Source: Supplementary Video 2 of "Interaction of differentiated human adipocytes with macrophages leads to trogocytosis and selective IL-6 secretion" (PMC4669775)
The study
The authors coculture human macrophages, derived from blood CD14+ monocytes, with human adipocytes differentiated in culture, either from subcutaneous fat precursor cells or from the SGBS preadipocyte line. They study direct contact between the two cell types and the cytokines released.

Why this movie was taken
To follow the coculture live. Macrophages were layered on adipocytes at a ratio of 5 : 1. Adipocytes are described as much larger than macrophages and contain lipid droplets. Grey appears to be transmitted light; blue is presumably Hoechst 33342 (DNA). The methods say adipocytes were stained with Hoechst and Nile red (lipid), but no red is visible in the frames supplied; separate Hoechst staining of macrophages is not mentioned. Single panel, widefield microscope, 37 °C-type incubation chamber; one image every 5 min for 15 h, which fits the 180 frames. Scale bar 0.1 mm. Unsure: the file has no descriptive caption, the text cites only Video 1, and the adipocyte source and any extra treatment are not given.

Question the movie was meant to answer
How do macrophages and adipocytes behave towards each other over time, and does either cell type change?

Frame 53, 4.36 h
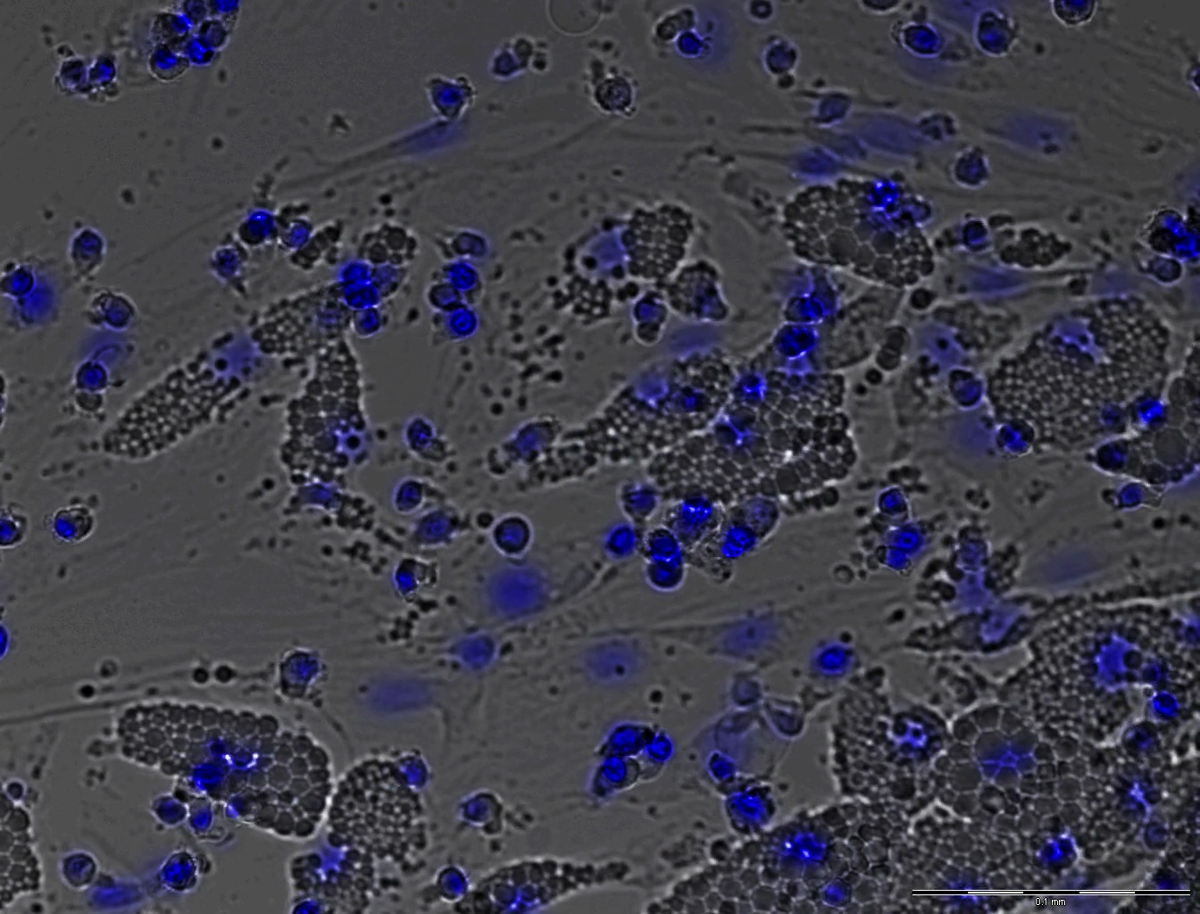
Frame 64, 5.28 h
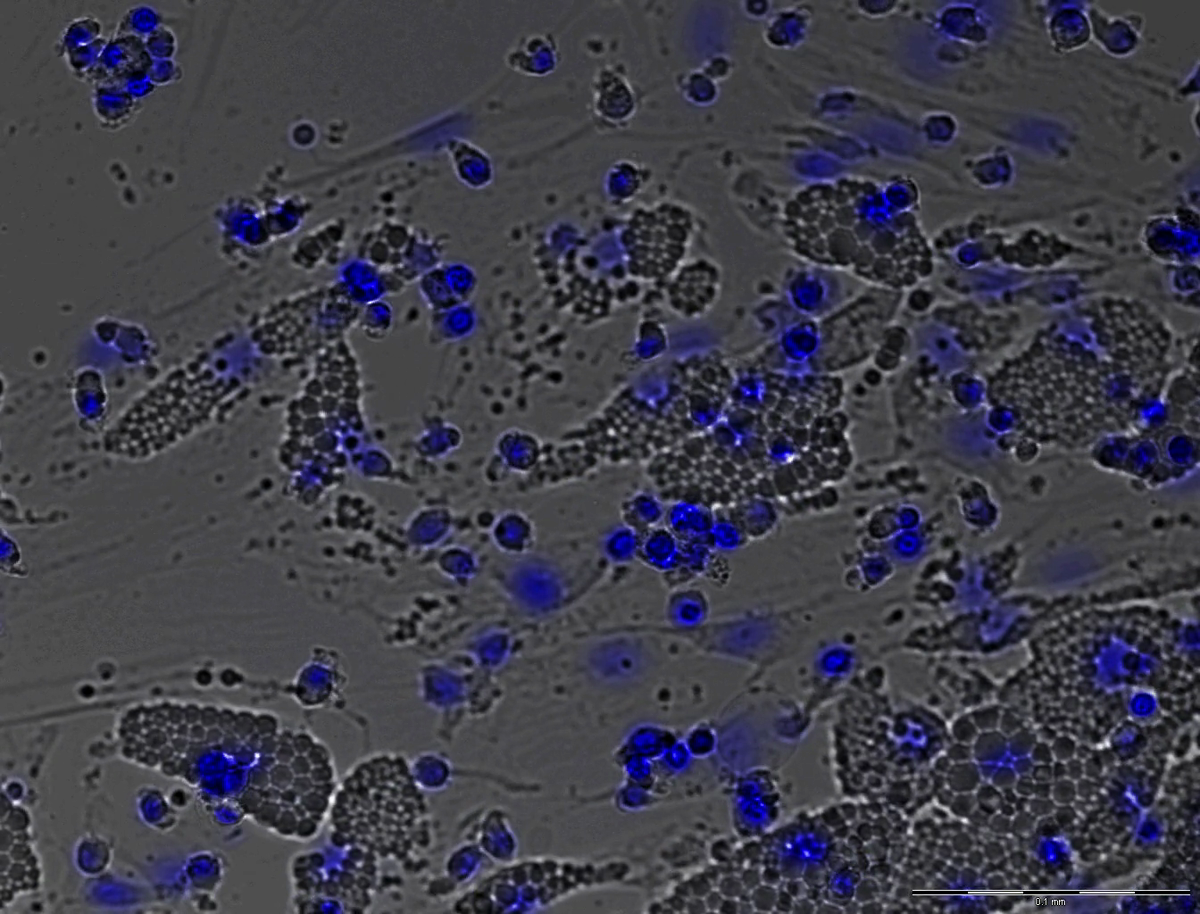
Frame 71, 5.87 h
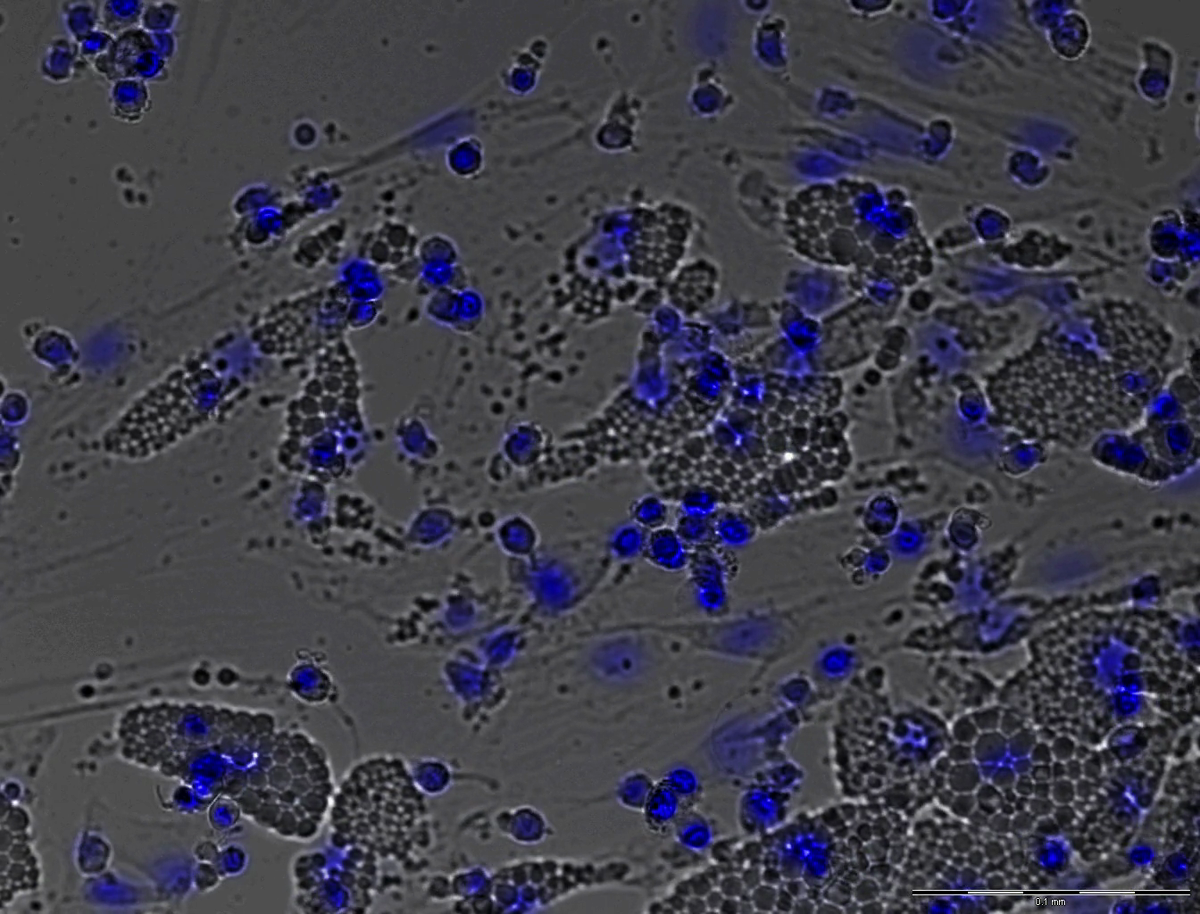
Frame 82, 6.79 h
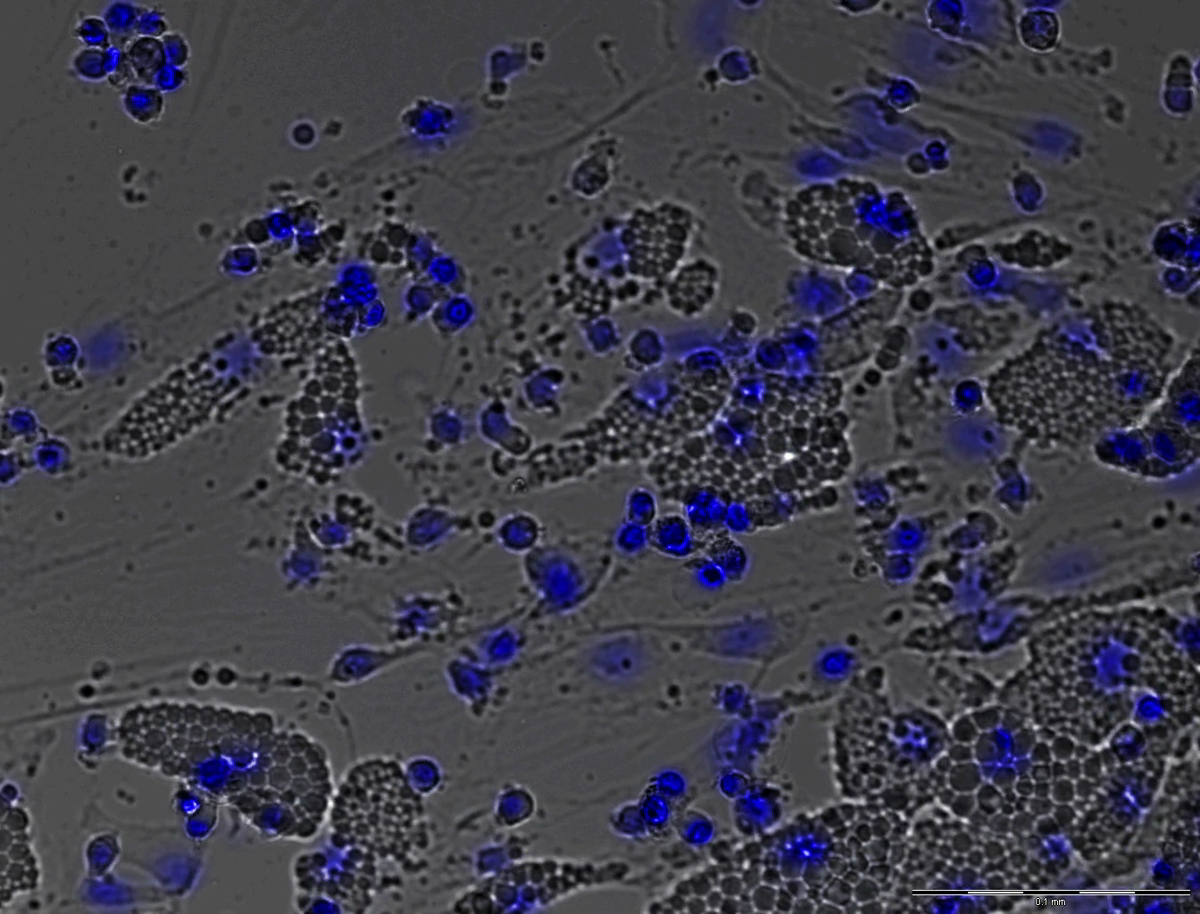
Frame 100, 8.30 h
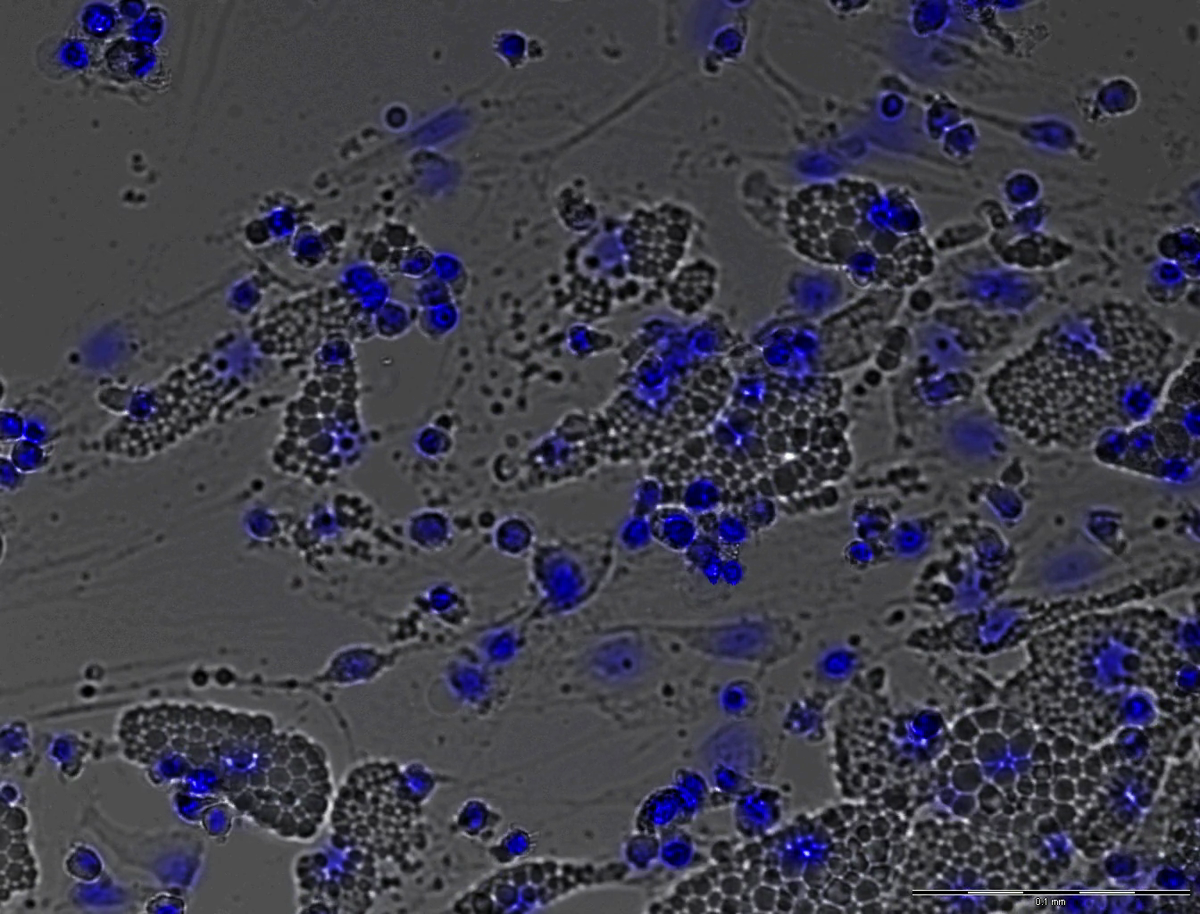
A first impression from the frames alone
The lipid-free precursor-like cells draw in at several places while adipocytes hold their shape. Seen: below the central tip a flat cell's edges become concave and its nucleus brightens and shrinks. At the top of the field cells become narrow with long thin branches. In the lower-left corner a broad pale cell becomes star-shaped late. Notes treat these as individual events; their recurrence suggests a response of this cell class. Inference: contraction from macrophage products, light or dye stress, or withdrawal from their medium. Undifferentiated precursors could be the more responsive partner in this coculture.

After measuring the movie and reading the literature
Eight of 14 flat support cells shrink
In this film of macrophages on fat cells, 8 of 14 trackable flat lipid-free cells had shrinking nuclei and 6 did not, and without a film lacking macrophages or dye the cause is untested, although general stress fits better than a special response to macrophages.

No control without macrophages, dye or light exists in this paper's videos, so the cause of what follows is untested.

The first reader proposed that lipid-free, precursor-like cells draw in at several places while adipocytes hold their shape, and that precursors may be the more responsive partner.

The contraction is real in a subset. Eight of 14 trackable lipid-free nuclei lose about 40% or more of their area; six lose less than 20%. Five of the eight are clear by eye; the other three have close neighbours. Below the central tip a nucleus falls from 1795 to 1054 px as mean blue rises from 67 to 104 and total blue changes little, and its margins become concave. A neighbour collapses in about 40 minutes. The lower-left cell becomes a star and then blebs, and a cell at the top condenses over frames 90-114. Focus is steady by then. Total blue is kept in five of the eight but rises in two and falls in one, so compaction is not equally secure in all.

Adipocytes in this film do hold their outlines: six of six measured bodies keep 87-110% of droplet area, although several of their nuclei measure 20-40% smaller. The contrast does not carry to Video 1, where one adipocyte contracts to 64% of its area, the upper-right adipocyte pair does not, and neither of two flat nuclei shrinks while trackable. That is too few cells to rank the two classes.

Macrophage activity around cells beforehand overlaps between contracting and stable cells (means 3.9 and 3.2). This neither supports contact strongly nor excludes it, and cannot address soluble factors. Three of the contracting cells are neighbours that move together, so they may be one tearing event.

General stress is my preferred, inferred reading, at about 50%. Late macrophages look dead by shape, bright-blue area nearly doubles and motion falls 43%. The assay's Hoechst dose is high, but the dose in the time-lapse is not stated, and published Hoechst-induced death came after 36 h in other cells. Six stable flat cells and well-stained, shape-stable adipocytes count against a simple dye effect.

The passages read and Figures 1, 3 and 5 do not report this; Figures 2, 4 and 6 were not opened. Retraction of stressed stromal cells is familiar biology. What remains is a modest, mixed and unexplained example.

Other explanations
1) Macrophage contact or products (about 25%). For: macrophages surround these cells, and touch V and P before contraction. Test run: blue motion within 70 px in frames 24-60 is 2.5, 1.3, 3.0, 1.2, 5.2, 3.1, 8.1, 6.9 for A, B, E, O, N, Q, V, P (mean 3.9) and 3.7, 2.1, 3.9, 4.3, 4.7, 0.7 for C, D, H, J, S, T (mean 3.2): overlapping, slightly higher in contracting cells. With n = 8 and 6 and a crude index this does not exclude contact, and it does not test soluble factors.
2) Medium change or tearing of a sheet under tension (about 20%). For: A, B and E are neighbours moving together at frames 56-82, so they may be one event rather than three; edges tear into branches at the top. Against: does not itself explain blebs and condensed nuclei.
3) Normal motility or mitotic rounding (about 3%). Against: A, E and O stay compact to the end and no division was seen.
4) Focus or segmentation artefact for the clear cells A, B, E, V, O (about 2%). Against: visible margins, steady sharpness, and total blue kept in A, B, E. It remains possible for P, Q and N.

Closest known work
Nearest opened: PMC11468280 (passages). Same: Hoechst harms cells during live imaging. Differs: ARPE-19 cells, continuous low dose, death after 36 h, no contraction of adipose precursors. PMC5289462 (passages). Same: human macrophages with preadipocytes. Differs: 31% less differentiation by day 14 in subcutaneous samples; no contraction in passages read. PMC4669775 (source, opened): trogocytosis and IL-6. PMC8718804 (not opened, title and abstract): blue light and PC3 motility. Left as new: only the uncaused description of mixed retraction among lipid-free cells in this coculture. Searches 22, 24, 30, 31, 37 gave no title or opening reporting it; that is a limited search.

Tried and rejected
First segmentation gave no output, rerun in a check. Automatic tracks of A and E failed and were replaced by hand-seeded ones. A's frame-40 area (2633 px) is inflated by an overlying macrophage, so frame 52 is its baseline. E at frames 66-90 is contaminated. F, K, L, M, R, U, G, I not counted. Macrophage nearness gave no clear separation. Conserved total blue as proof of compaction was rejected for O, Q and V. Video 1 nucleus P2 rejected after frame 32; Video 1 green masks merge after frame 28. Nearly unchanged frames every sixth frame in Video 1 make its time scale uncertain. The phototoxicity claim was lowered because published death came later than this film lasts.

